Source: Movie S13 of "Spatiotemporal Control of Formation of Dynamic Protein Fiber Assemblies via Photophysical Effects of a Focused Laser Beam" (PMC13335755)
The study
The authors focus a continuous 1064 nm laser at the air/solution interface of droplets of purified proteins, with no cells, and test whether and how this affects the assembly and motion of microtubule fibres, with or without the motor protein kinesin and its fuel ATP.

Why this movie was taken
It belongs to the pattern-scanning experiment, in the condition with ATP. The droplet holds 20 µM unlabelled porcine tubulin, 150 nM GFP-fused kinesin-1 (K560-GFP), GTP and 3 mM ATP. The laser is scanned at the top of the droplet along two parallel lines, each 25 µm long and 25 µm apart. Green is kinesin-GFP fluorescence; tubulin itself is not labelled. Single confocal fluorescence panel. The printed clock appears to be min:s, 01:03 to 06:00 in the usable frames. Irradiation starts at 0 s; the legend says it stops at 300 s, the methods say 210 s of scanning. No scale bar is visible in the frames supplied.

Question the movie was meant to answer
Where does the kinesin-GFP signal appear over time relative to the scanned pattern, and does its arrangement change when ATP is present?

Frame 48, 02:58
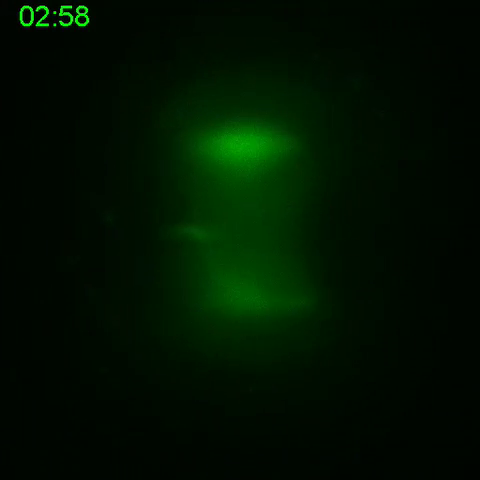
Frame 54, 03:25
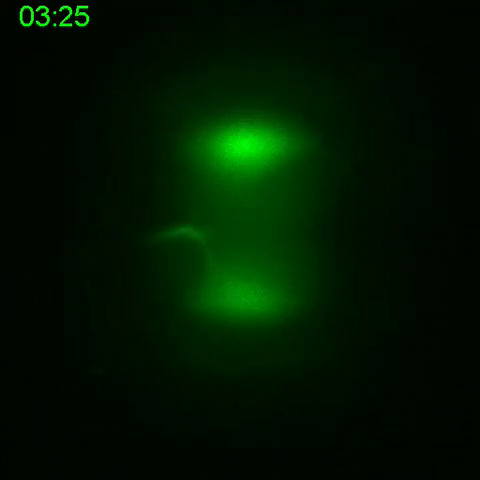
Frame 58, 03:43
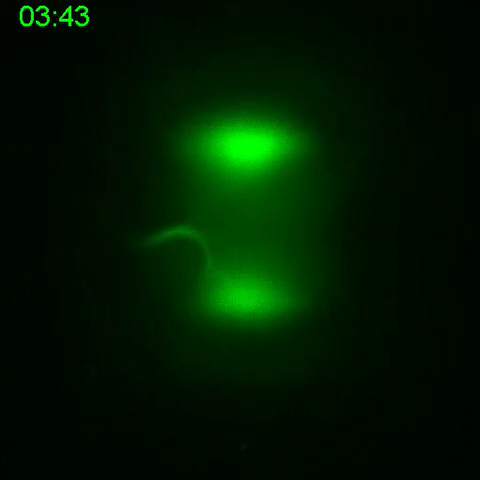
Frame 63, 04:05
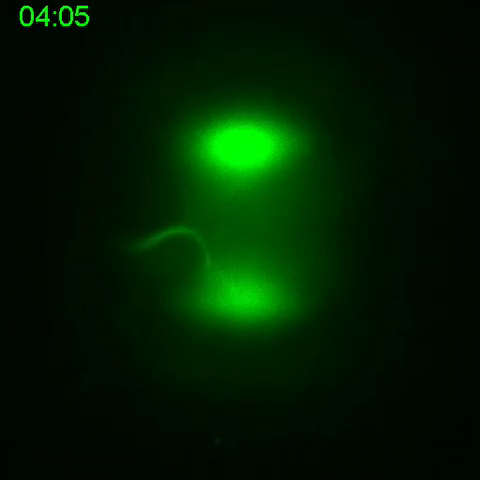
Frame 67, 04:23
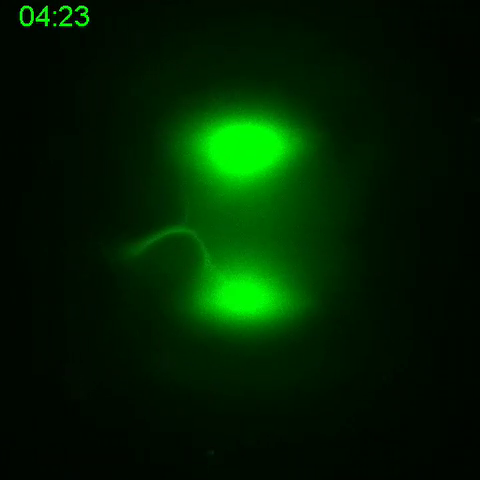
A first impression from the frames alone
Kinesin favours the outer limb, far from the source, and lasts longest there. Seen in frames: from 02:49 to about 03:43 the bend and outer limb are clearly more strongly marked than the inner limb, although the inner limb lies closer to the kinesin-rich lower core. After shut-off the outer stretch also stays visible longest (05:07 to 05:25). According to the earlier notes, S12 shows the inner bundle to be the older and thicker part, so filament number alone should give the opposite gradient. Established knowledge: kinesin-1 with ATP walks to the plus end. Inference: the bundle may be polarity-biased with plus ends pointing outward, so walking motors pile up toward the outer end. This would be a label-distribution signature of ATP-driven transport without any visible sliding. Alternatives are a tilted inner limb, masking by core haze, more filaments in the outer limb, or laser heat weakening binding near the core.

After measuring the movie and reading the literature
Uneven kinesin glow along one bent fibre
In the one bent microtubule bundle filmed, the bend glowed more than the part leading to the laser line and the outer side glowed longest after the laser stopped, but the outermost end was never the brightest part during irradiation and nothing shows that motors walked outward.

The tests that would decide this (z-stack, labelled tubulin, filament polarity, a comparable bundle without ATP) do not exist for this experiment. One bundle in one droplet was filmed.

With ATP, fibres from the two scanned lines gather into a bent bundle that grows left. The bend carries more kinesin glow than the inner limb in 29 of 30 laser-on frames, and the outer limb outlasts the inner in 6 of 6 laser-off frames. These two parts of the observation stand. The wider claim does not: the outer limb exceeds the inner in only 16 of 30 laser-on frames, none before 03:51, although its freshly grown base does so earlier. The tip never exceeds bend or inner limb during irradiation (0 of 30). The labelled front moves at about 0.09 µm/s and is some 4 µm short of the limb seen in transmission at 03:43. Outward pile-up predicts a bright end, unless that end was out of focus.

The argument that the inner bundle is thicker and should therefore glow more compares two images that do not coincide. Specks register within 1-2 px, yet the inner glowing line lies 1.5-2 µm beside the dark line, and no glow ridge sits on the dark line where an artificial one is recovered. Different depths or strands within one confocal slice, with core haze, are my preferred cause; this is inferred.

After shut-off, transmission detail of the inner limb and bend sinks towards background by 05:25 while outer limb and tip remain. Label lasting where the fibre lasts needs no preferred binding. One result speaks against simple defocus: in the first frame after shut-off the inner limb became sharper in transmission while its glow fell from 32 to 5. Release of laser-held kinesin is a serious rival, about 20%; the focus-plus-fibre-loss account is about 50%; outward walking about 5%.

Without ATP there is no bundle to compare. In S9, with ATP, outer thirds are brighter in 17 of 30 cleaned segments, or 40 of 66 before cleaning: no robust gradient.

The paper reports and pictures the bundle and draws the set-up but gives no kinesin profile. The nearest opened study measured motor and microtubule profiles in asters with both labelled; plus-end accumulation is known for kinesin-4, and kinesin-1 clusters in mixed bundles run under 1 µm with reversals. What is left as new is a single unnormalised profile.

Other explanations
1. Laser-dependent kinesin near the scan line (trapped or heat-dependent label), released at shut-off: about 20%. For: bend and inner glow collapse in one 4.4 s frame while structure is still visible; both bright cores lose their focus together, 254 to about 100-148. Against: it explains the abrupt loss, not why the inner limb is dimmer during irradiation.
2. More filaments at the bend, where both fans merge: about 15%. For: fans converge there in S12. Untested: tubulin is unlabelled.
3. Outward walking with plus ends outward: about 5%. For: K560 with ATP walks to plus ends (established knowledge); the tip keeps its label longest after shut-off. Against: tip > bend in 0 of 30 laser-on frames; front about 0.09 µm/s versus roughly 0.5-0.8 µm/s for free walking (established knowledge), trailing the transmission limb. A tip out of focus would weaken this.
4. Haze masking alone: about 5%. Synthetic ridges survive the haze.
Remaining about 5%: none of these.

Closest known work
Nearest opened: PMC10014072 (passages read). It measures and models motor versus microtubule distribution in asters with both labelled and motors walking toward the centre. Same: walking motors shape a density profile. Differs: geometry, direction, motors. Left as new here: only an unnormalised kinesin profile along one laser-made bundle, no established mechanism.
PMC9835929 (opened, passages): kinesin-4 accumulates at plus ends into motor-rich segments; different motor, real tip accumulation.
PMC9730755 (opened, passages): kinesin-1 clusters in bending bundles described as randomly mixed in polarity, runs under 1 µm with reversals; argues against long-range pile-up in such bundles.
PMC13335755 (source, opened): same bundle, no gradient reported.
PMC6139881 (not opened): kinesin-1 crowding on single microtubules.

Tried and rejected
Saturation as the source: bend > inner already before the first saturated pixel at f56. Background method: a stricter measure above the brighter flank gives the same counts to within a frame or so. Misregistration: specks agree within about 1-2 px. Haze alone: synthetic ridges are recovered. S12 darkness as thickness: rejected because of the offset. Simple loss of focus of the inner limb at shut-off: weakened, since its transmission detail rose. Ridge width: bounded by the window. S9 outward enrichment: 17 of 30 after cleaning. S11 as control: no bundle.

